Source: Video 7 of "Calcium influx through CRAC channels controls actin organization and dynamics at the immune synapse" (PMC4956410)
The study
The authors let human T cells spread on antibody-coated coverslips, which makes them form a structure resembling an immune synapse, and ask how calcium entry through CRAC channels relates to the actin cytoskeleton there. Most of the work uses the Jurkat T cell line.

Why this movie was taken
To examine primary human CD4+ T lymphoblasts in a more physiological setting. The cell expresses Lifeact-GFP (greyscale), which labels F-actin, and has spread on anti-CD3 plus the integrin ligand ICAM-1. Spinning disk confocal; each image is a maximum intensity projection of 3 planes 0.25 µm apart at the cell footprint. Three panels play side by side and represent successive bath conditions, not simultaneous events: left, 0.5 mM external calcium; centre, 1.3 min after perfusion with 0 calcium; right, 2.2 min after perfusion with 2 mM calcium. Images were acquired every 2 s; playback 40x. No clock is printed. Scale bar 5 µm.

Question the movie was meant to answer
Do the distribution and movement of F-actin at the contact face differ between the three external calcium conditions, and if so, how and where?

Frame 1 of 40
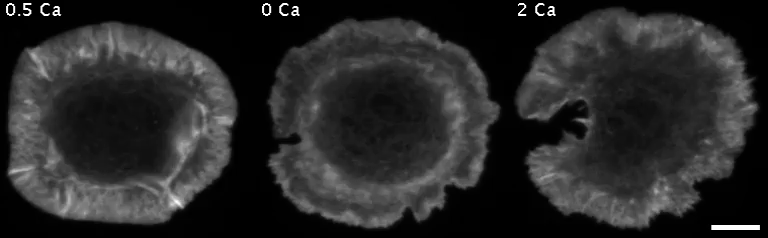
This primary CD4+ T cell has flattened onto anti-CD3 and ICAM-1, which engage its T cell receptors and the integrin LFA-1, and has built a synapse-like contact whose F-actin is reported by Lifeact-GFP. In such contacts, Arp2/3-driven polymerization at the rim normally pushes the membrane outward while actin flows inward; further in, myosin II gathers filaments into arcs, and the centre becomes actin-poor, where vesicles and ER can approach the membrane. Receptor signalling empties ER calcium stores, so STIM1 opens Orai1 (CRAC) channels. Changing bath calcium tests whether that influx feeds back on the actin.

In 0.5 mM calcium, the cell has a broad peripheral lamellipodium crossed by radial bundles, with thin, probably contractile cables along its inner border, one joining a radial bundle at a corner of the cell. The centre is strongly depleted. In 0 calcium, F-actin also forms a nearly continuous inner ring, separated from a ruffled outer rim by a dimmer zone. In 2 mM calcium, that distinct ring is absent: F-actin is concentrated in a jagged rim grading into the interior, and a deep cleft holds strands that may be retraction fibres. Flow cannot be judged from a still, and one cleft need not be a calcium effect.

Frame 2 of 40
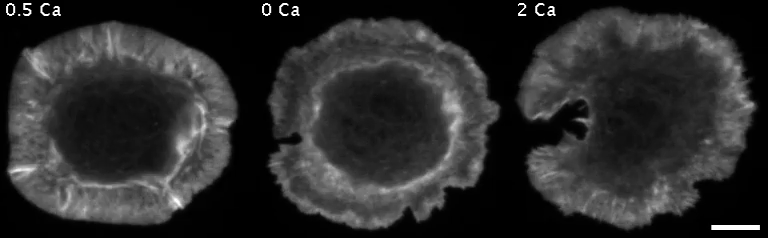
In 0 calcium, the T cell's inner F-actin ring looks tighter, but the structure has probably changed little. The ring is brighter and narrower, most clearly along one flank and the adjoining lower arc, and its border with the depleted centre is more abrupt. The outer margin and its notches barely move, so the contact is neither spreading nor retracting. Myosin II compaction or local assembly could sharpen a ring, but fine structure becomes crisper in all three panels at once, so better focus or image quality can explain much of the gain.

In 0.5 calcium, the inner cables shift inward by roughly 0.15 µm in 2 s while the radial bundles keep their places. This is a first hint of retrograde flow: the cables look like a moving part of the network rather than fixed anchors. In 2 mM calcium, F-actin stays in the jagged rim with no inner ring, and the cleft and its strands persist.

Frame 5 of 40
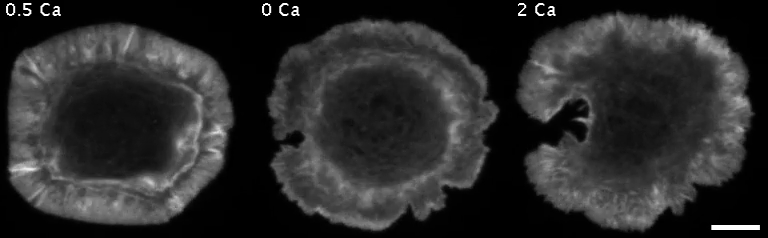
In 0.5 calcium, the T cell carries its inner cables inward. The lower cable moves about 0.3 to 0.7 µm toward the depleted centre over 6 to 8 s while the outer edge barely moves, which is retrograde flow at roughly 50 to 80 nm/s. Rim polymerization and myosin II pulling could both drive it. Radial bundles turn over meanwhile: one corner bundle fades and another appears at the top.

In 0 calcium, the inner ring stays compact for most of the interval, then abruptly becomes dimmer, broader and patchier. So sudden a change, with the outline, notches and dim outer zone unchanged and the rim slightly dimmer too, is more likely a small focus shift away from a ring lying just above the coverslip than real relaxation.

In 2 mM calcium, a short radial bundle forms in the rim above the cleft, but F-actin stays peripheral and no inner ring assembles.

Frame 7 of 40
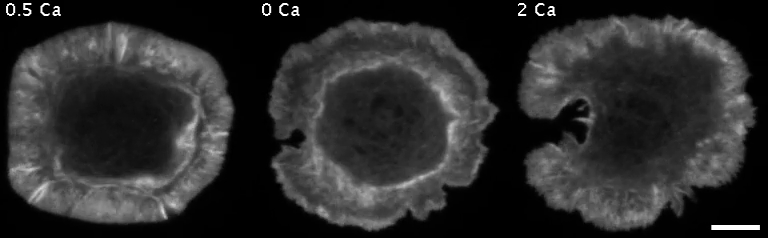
In 0 calcium, the inner F-actin ring is a compact, nearly continuous belt with the same outline and the same kink on one flank. Its full definition returned within one 2 s frame and then held, while the rim and notches stayed put. A whole ring is unlikely to rebuild in place that fast, so the preceding dip was most likely focus. Inside it, central F-actin is slowly rising relative to the rim, an early sign that the centre is filling without calcium.

In 0.5 calcium, the cables keep sliding toward the centre, about 0.4 µm on the flank in 4 s, and the radial bundles keep turning over: one forms at a lower corner and another beside the bundle at the top. The new corner bundle bends at its inner end into a faint arc along the inner border, consistent with formin-built radial filaments feeding myosin-rich arcs, as described in other T cells (PMC5560663).

In 2 mM calcium, F-actin remains in the jagged rim, and the cleft and its strands persist with no inner ring.

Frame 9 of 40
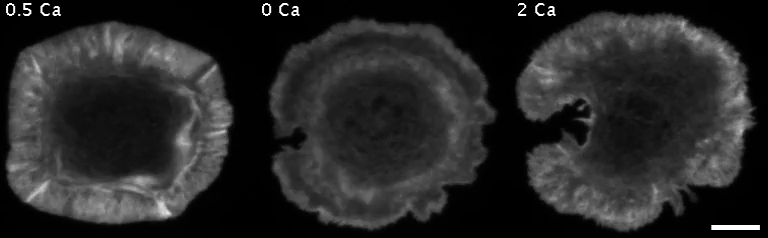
In 0.5 calcium, the T cell builds radial actin bundles in about 4 s, mainly at its corners. One spans the lamellipodium at the upper corner opposite the cleft-bearing lobe of the other panels' cells. It appears as a faint line along most of its length, then thickens while the F-actin beside it thins. At a lower corner, two parallel streaks close into one line. Both favour lateral gathering of existing filaments, or a membrane fold, over slow growth from the edge. Another bundle strengthens at the opposite upper corner as the pair at the top fades. Bundles at corners, with straighter edges between, would fit sites bearing tension, though this is a guess. The inner cables do not stay put: they keep moving inward at about 80 nm/s, and faster on one flank.

In 0 calcium, the ring and most of the footprint dim and blur within one frame, while the outline and dim zone persist. This repeats the earlier focus-like dip, so I do not read it as disassembly.

In 2 mM calcium, F-actin remains peripheral, with no inner ring.

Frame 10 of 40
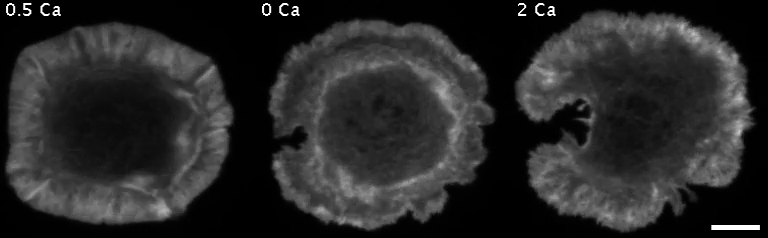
In 0 calcium, the T cell's inner F-actin ring had not come apart: one frame later it is again a sharp, nearly continuous belt, with the same kinks and the same dim zone outside it. This second rapid recovery supports the focus explanation. The real change is inside the ring, where central F-actin has risen to about 0.46 of rim brightness, from about 0.33 a few seconds into the panel, and the rise continued through both focus dips. Small gaps in this thickening meshwork hold nearly the same places, so it is not being swept away quickly. Slower removal or new central assembly could fill the centre; organelles pressing near the membrane could make the gaps, but these are guesses.

In 0.5 calcium, the corner bundles and inner cables persist but look weaker and softer together. Some of that loss is probably focus too, so bundle turnover should be judged by position rather than brightness.

In 2 mM calcium, F-actin stays in the jagged rim; the cleft and its strands persist, with no inner ring.

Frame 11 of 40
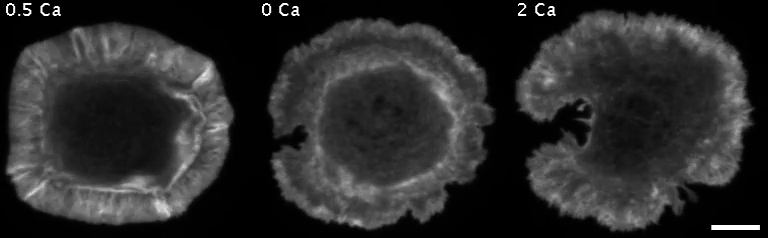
In 0.5 calcium, the T cell's inner cables form a more connected contractile-looking network than I could see before. The upper cable resolves into at least two strands enclosing a small gap, and one strand runs on toward the flank cable. The lower cable draws a thin, nearly straight line along most of the inner border and meets the flank cable at a corner. Straight spans between corners suggest filaments under tension, probably from myosin II, which is not labelled here. Since every cable, radial bundle and lamellipodial streak sharpened together in one frame, last note's weakening was mostly focus, and this is not sudden assembly. The upper corner bundle does broaden into a wedge toward the cell edge, which fits lateral gathering of filaments or a membrane fold.

In 0 calcium, the inner ring and its dim outer zone hold their outline. In 2 calcium, F-actin stays in the jagged rim, without cables or a ring.

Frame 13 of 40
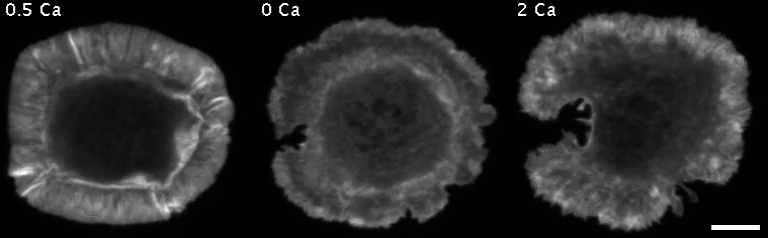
In 0.5 calcium, the T cell keeps remodelling its radial bundles while the whole cable network slides inward at about 0.1 µm/s. The wedge at the upper corner frays into several thinner streaks, so that gathering did not end in one thick bundle. At the top, one bundle sharpens as its neighbour fades, and the lower corner bundle narrows to a line that meets the junction of two inner cables. Radial bundles joined to cables at such vertices would fit load passed between rim and cable, though tension is only inferred.

In 0 calcium, the inner ring dims and softens over two successive frames, but its course and the central gaps persist, and central F-actin does not fall with it. Given the earlier recoveries, focus remains the likelier reading than disassembly. A smooth, rounded patch appears in the rim beside the existing small lobe, possibly a ruffle or bleb.

In 2 mM calcium, an existing F-actin accumulation in the lower lobe opposite the cleft condenses into a compact focus within 2 s, probably local gathering or a small fold. F-actin otherwise stays peripheral, with no ring.

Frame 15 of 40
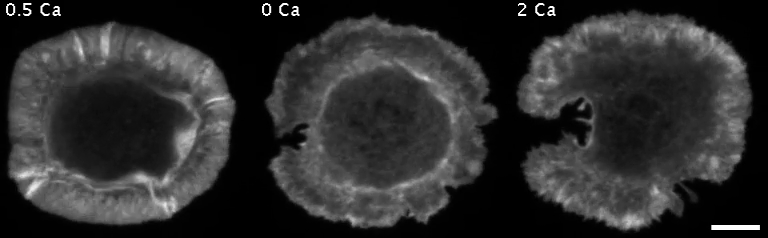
In 0.5 calcium, the T cell swaps one radial bundle for another, and its inner network changes shape with them. The frayed bundle at the upper corner loses its inner end over about 4 s; the sharp bend where it met the inner cable smooths into a broader, more diagonal band, while the gap outside it darkens. That fits the bundle having held the bend outward, so it supports my load-sharing guess without proving it. At the top, a second bundle appears within 2 s and thickens in the next frame. The lower cable doubles: a second strand appears on its rim side, bowing toward the rim and reaching the corner bundle. Since the older strand is sliding inward, new assembly behind it is as likely as splaying of one cable.

In 0 calcium, the ring returns over two frames as a thin continuous belt, a third recovery that again argues for focus, and the centre goes on slowly filling. Small pointed extensions appear at the edge.

In 2 mM calcium, the F-actin foci, cleft and jagged rim persist, with no ring.

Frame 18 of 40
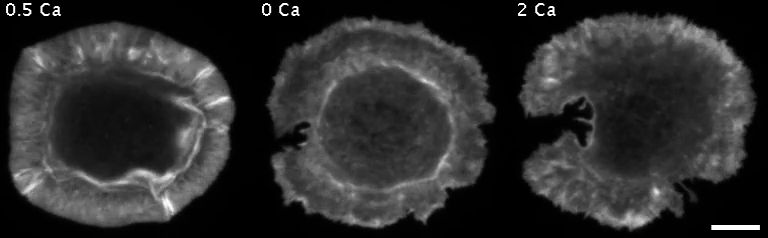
In 0.5 calcium, the T cell renews its flank cable by building a new one on the rim side of the old. The old band thins, then a beaded F-actin line appears just outside it within one frame. By the next frame that line is a continuous strand linking the upper corner cable to the lower junction. The broad patch of F-actin inside is left behind and narrows and dims, but remains. New arcs forming at the inner border of the lamellipodium while older ones slide inward and are lost would fit formin and myosin II arc turnover known in T cells (PMC5560663), but a fold coming into focus could contribute. The network therefore keeps its place while its strands travel through it and are replaced. Radial bundles also form at both upper corners as those at the top fade.

In 0 calcium, the inner ring keeps its course, and the rounded patch in the rim fades. In 2 mM calcium, the focus in the lobe opposite the cleft fades while another, in the lower lobe beside the small notch, brightens; the cleft and jagged rim persist, without a ring.

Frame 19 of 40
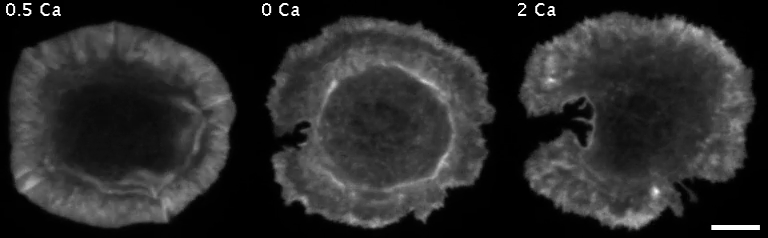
In 0.5 calcium, the T cell most likely keeps its actin network while the imaged plane shifts. The cables, radial bundles and lamellipodial streaks all dim and soften together within 2 s, too broadly and too fast for disassembly. The new flank strand still runs just outside the old F-actin patch, so the two are separate structures and the replacement stands. The patch remains faintly visible, so I can't yet say it has been lost. The strand now looks interrupted toward the lower junction, and a small dark gap opens where it meets the upper corner cable; whether it has really broken needs a sharper frame. The outer edge looks more angular, with a fine radial line ending at a point at the top, consistent with bundles bearing load at corners.

In 0 calcium, the inner ring stays nearly continuous, though its lower stretch is thin. In 2 mM calcium, the notch-side F-actin focus stays bright and almost unchanged while the one in the neighbouring lobe keeps fading; no ring forms.

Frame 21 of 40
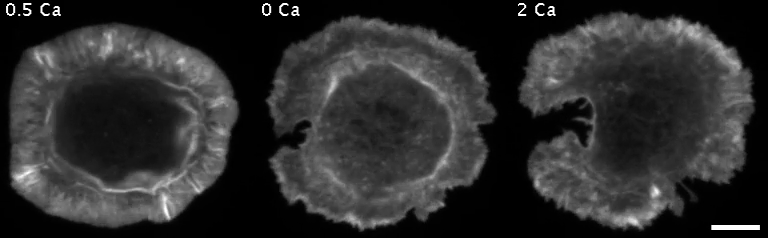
In 0.5 calcium, the T cell adds a second inner F-actin strand on the rim side of an older one, this time at the upper corner. It emerges faintly along the lamellipodium's inner border, then sharpens within 2 s into a kinked cable running toward the flank, while the old cable persists inside it. A cable also appears on the opposite flank, so F-actin now nearly encloses the depleted centre. Refocusing explains some of this sharpening, but repeated placement outside older strands supports arc renewal at the border. The flank strand still reaches the lower junction, so it had not broken there, and the patch inside it is clearly visible again. At one lower corner, two radial bundles that had been converging merge into one wedge, and another forms beside the opposite lower bundle.

In 0 calcium, the ring opens locally: its lower arc breaks within about 4 s and a fainter band lies on its rim side, while the rest of the ring keeps its course. The rest staying sharp argues against focus alone.

In 2 mM calcium, fine radial streaks appear in the rim opposite the cleft; F-actin stays peripheral, with no ring.

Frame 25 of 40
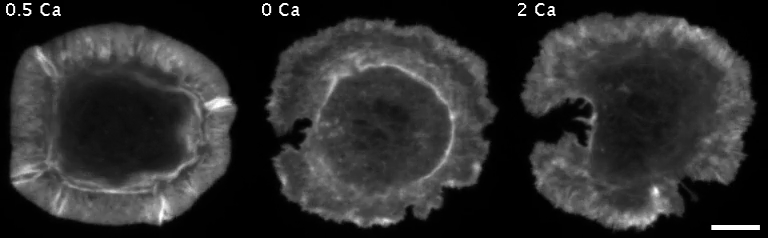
In 0.5 calcium, the T cell renews its lower cable just as it did the flank and upper corner cables. Short F-actin segments appear on the rim side, join into a strand parallel to the old cable within about 4 s, then straighten as the old one fades. At the upper corner, the older inner strand also fades, completing the replacement begun earlier. Strands form at the lamellipodium's inner border and then drift inward at about 70 nm/s, which fits continuous arc turnover, probably formin-built and myosin II-tensioned. On the flank, a diffuse radial streak condenses into a line in 4 s, then widens into a bright wedge at a pointed edge, again suggesting lateral gathering or a fold.

In 0 calcium, the inner ring brightens and narrows on its flanks while its lower arc stays open; a band from the rim side is drifting slowly inward toward that gap. Central F-actin has stopped rising, at about half of rim brightness.

In 2 mM calcium, thin strands appear at the rim's inner border above the cleft, a first sign of arcs, and a small F-actin cluster brightens briefly in the centre. The notch-side focus and jagged rim persist, without a ring.

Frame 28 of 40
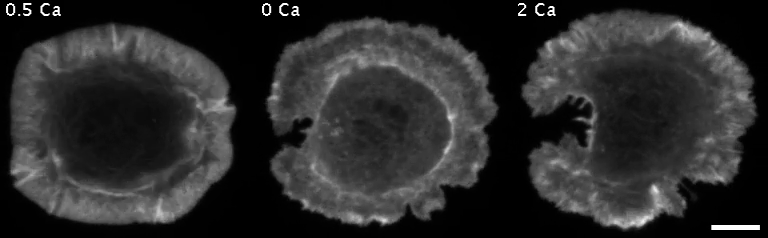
In 0.5 calcium, the T cell takes down part of its network as well as renewing it. Over about 4 s, before everything dims together in the last frame (most likely focus), the upper corner bundle opposite the wedge loses its inner end and the cable below it disappears from that corner downward. Their joint loss fits load passing between them, though it doesn't prove it. On the other flank, the F-actin patch condenses within 2 s into a band joining the upper and lower cables, while the strand outside it fades, so older F-actin can be regathered, probably by myosin II. A radial bundle also forms at the top within 2 s.

In 0 calcium, the inner ring closes again: a band that drifted in from the rim side now fills the lower arc, while the flank that had brightened broadens and dims. So slow inward movement still reaches the ring without calcium, although the ring as a whole stays at the same radius.

In 2 mM calcium, F-actin stays peripheral with sharper radial streaks, and the thin strands lengthen into faint arcs along the rim's inner border, most likely weak arc assembly, with a slight focus change possible.

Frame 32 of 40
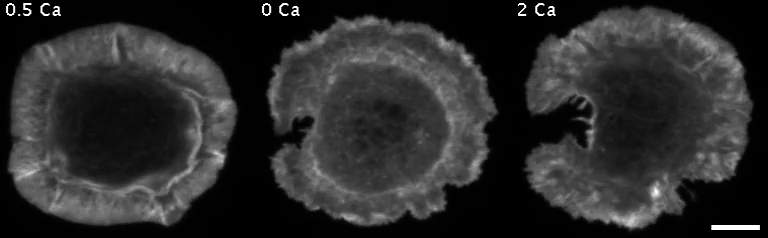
In 0.5 calcium, the T cell builds a continuous flank cable over about 8 s. A strand appears on the rim side of the F-actin patch, becomes continuous, then thickens, while the patch shrinks to a faint remnant. The whole strand drifts inward at about 70 nm/s as it matures. Near the lower corner, a new segment forms along the lamellipodium's inner border, outside a fading diagonal band, then joins the flank and lower cables. A further strand appears rimward at the upper corner. Repeated assembly at this border strengthens the arc-renewal reading, with myosin II probably aligning and tightening filaments. The flank wedge loosens as another radial focus forms further down the edge.

In 0 calcium, the inner ring dims and broadens, while the rim and central meshwork stay crisp. A small focus shift toward the membrane could explain this; real loosening remains possible.

In 2 mM calcium, the arc along the top fades, but the one on the upper flank opposite the cleft survives and moves inward, now meeting a forked radial bundle that crosses the rim. The notch-side F-actin focus persists.

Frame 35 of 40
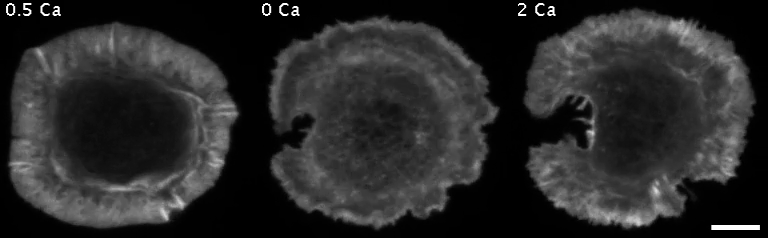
In 0.5 calcium, the T cell rebuilds the junction between rim and cable network at the flank. A faint radial line extends the upper cable outward to the pointed edge within 2 s, then becomes a pair of bright bundles by the end. Meanwhile the flank cable thins and splits into finer strands, so a cable can be dismantled within seconds of maturing. As the lower cable's kinks straighten, the upper corner opposite regains a sharp radial bundle. Cables meeting radial bundles at a pointed edge fit load sharing, probably through myosin II, though tension is not measured.

In 0 calcium, the inner ring fades and broadens over about 4 s, mostly in the last frame, when the rim dims too; a small star-shaped F-actin cluster and the central meshwork stay visible. A focal plane nearer the membrane could spare these while losing a higher ring; real loosening needs a recovery test.

In 2 mM calcium, fine spikes sharpen along the upper rim and the notch-side F-actin focus loosens into streaks. The arc at the inner border of the upper flank strengthens into a kinked strand and slides inward at roughly 0.1 µm/s, so retrograde movement is clear here, although no full ring forms.

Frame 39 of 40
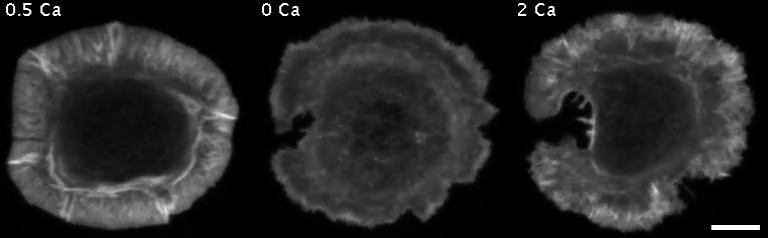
In 0.5 calcium, the T cell assembles another flank cable at the lamellipodium's inner border. Short F-actin segments join within about 4 s into one strand that straightens over the next 4 s, while the finer strands inside it fade. The lower cable gains a rimward strand that then closes onto the old one, and the paired bundles at the pointed edge merge into one. Cables also extend up the opposite flank as radial bundles form below. This again fits arc renewal, with lateral gathering probably driven by myosin II.

In 0 calcium, the inner ring does not regain its definition, staying broad and faint while gaps in the central meshwork persist. Earlier dips reversed within a frame or two, so real loosening is possible. However, rim, ring and centre all dim together by about 15%, so a lasting focus shift explains at least part of it.

In 2 mM calcium, thin F-actin arcs become clearer along the rim's inner border and keep sliding inward at about 65 to 90 nm/s, giving the depleted centre a sharper boundary. The arc network is being rebuilt, while most F-actin stays peripheral.

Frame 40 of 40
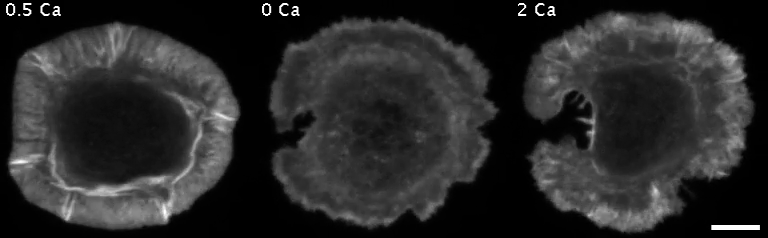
In 0.5 calcium, the T cell incorporates another rimward F-actin strand into its lower cable. The short, faint segment beside the cable brightens within 2 s and fuses with the older strand. The cables as a whole keep sliding inward at about 70 nm/s, so new F-actin joins from the lamellipodial side of a network already moving toward the centre. Formin-built arcs bundled by myosin II would fit. The forked bundle at the lower corner narrows as its diagonal link to the cable fades.

In 0 calcium, the ring stays broad and faint and the central meshwork persists. In 2 mM calcium, the arcs and the peripheral F-actin persist.

Across the movie, two differences stand out. The centre stays depleted at both calcium levels but fills with F-actin without calcium, nearly reaching half of rim brightness. Actin also moves inward without calcium, but about two to three times more slowly through the cable zone than in 0.5 calcium, and movement is largely restored in 2 mM calcium. Calcium entry probably supports both retrograde flow and central clearing, though this is one cell.

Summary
The T cell's receptor and LFA-1 contacts support an F-actin network: a lamellipodial rim, contractile-looking arcs along its inner border, and an actin-poor centre. Each panel covers about 78 s in its own bath.

In 0.5 mM calcium, the centre stays dark while arcs form at the lamellipodium's inner border, slide inward at about 70 nm/s (up to about 115) and fade. New strands join on the rim side within about 4 s, at the flank (about 34 s), upper corner (40 s) and lower cable (48 s). Radial bundles between corners last seconds; those at corners last tens of seconds, drift sideways and merge.

In 0 calcium, the centre fills with F-actin, from about a third to half of rim brightness over the first 40 s, then levels off. The inner ring keeps its radius; its lower arc opens at about 38 s and is refilled by 54 s by a band drifting in from the rim side. The ring blurs from about 60 s; because the whole footprint dims after 68 s, focus explains part of this.

In 2 mM calcium, F-actin is mainly peripheral. Thin arcs appear from about 42 s and slide inward at about 80 nm/s, sharpening the central border by 76 s without darkening the centre further. The cleft persists.

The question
Yes, for this cell. Distribution: the centre/rim brightness ratio stays near 0.2 in 0.5 calcium and 0.25 in 2 calcium, but climbs from about 0.3 to 0.5 in 0 calcium (frames 2 to 20). F-actin is peripheral and arc-bordered with calcium; without it, it also occupies the centre and a band around it.

Movement: actin flows inward in all three baths, at different speeds. Depending on method and zone, from rim through cable zone, it is about 55 to 110 nm/s in 0.5 calcium, 15 to 40 in 0 calcium, and 40 to 55 in 2 calcium. In 0 calcium it slows further with time, and most of the ring is stationary. Calcium entry therefore probably supports retrograde flow and central clearing. A second primary cell, on anti-CD3 without ICAM-1, has the same central difference (about 0.14, 0.37 and 0.15). Few cells, focus shifts and a fixed bath order limit the causal claim.

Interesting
1. In 0.5 calcium, radial bundles meet inner cables at corners, and a bend smooths when its bundle loses its inner end (frame 15). Rim and arcs may share load. Moderately sure of the linkage, unsure of the tension. Test: laser-cut bundles, image myosin II, and use traction force microscopy.

2. After calcium returns, the rim is strong and the centre already cleared before clear arcs appear, over 2 min after perfusion. Arc assembly may recover more slowly than rim polymerization and clearing. Moderate confidence that the arcs are real, because they travel; low for the mechanism. Test: image continuously through calcium readdition in TIRF, with myosin II labelled and with formin or Arp2/3 inhibitors.

3. In 0 calcium, the centre fills evenly in about 40 s while the ring around it hardly moves. Local assembly or slower disassembly would fit better than delivery by flow, which is weak. Moderate confidence in the filling, low in the cause. Small F-actin clusters also appear there, but one forms in the centre in 2 calcium too (frames 21 to 25), so they need not be a calcium effect. Test: photoactivate or bleach central actin and compare its appearance and decay across baths, with the order reversed.

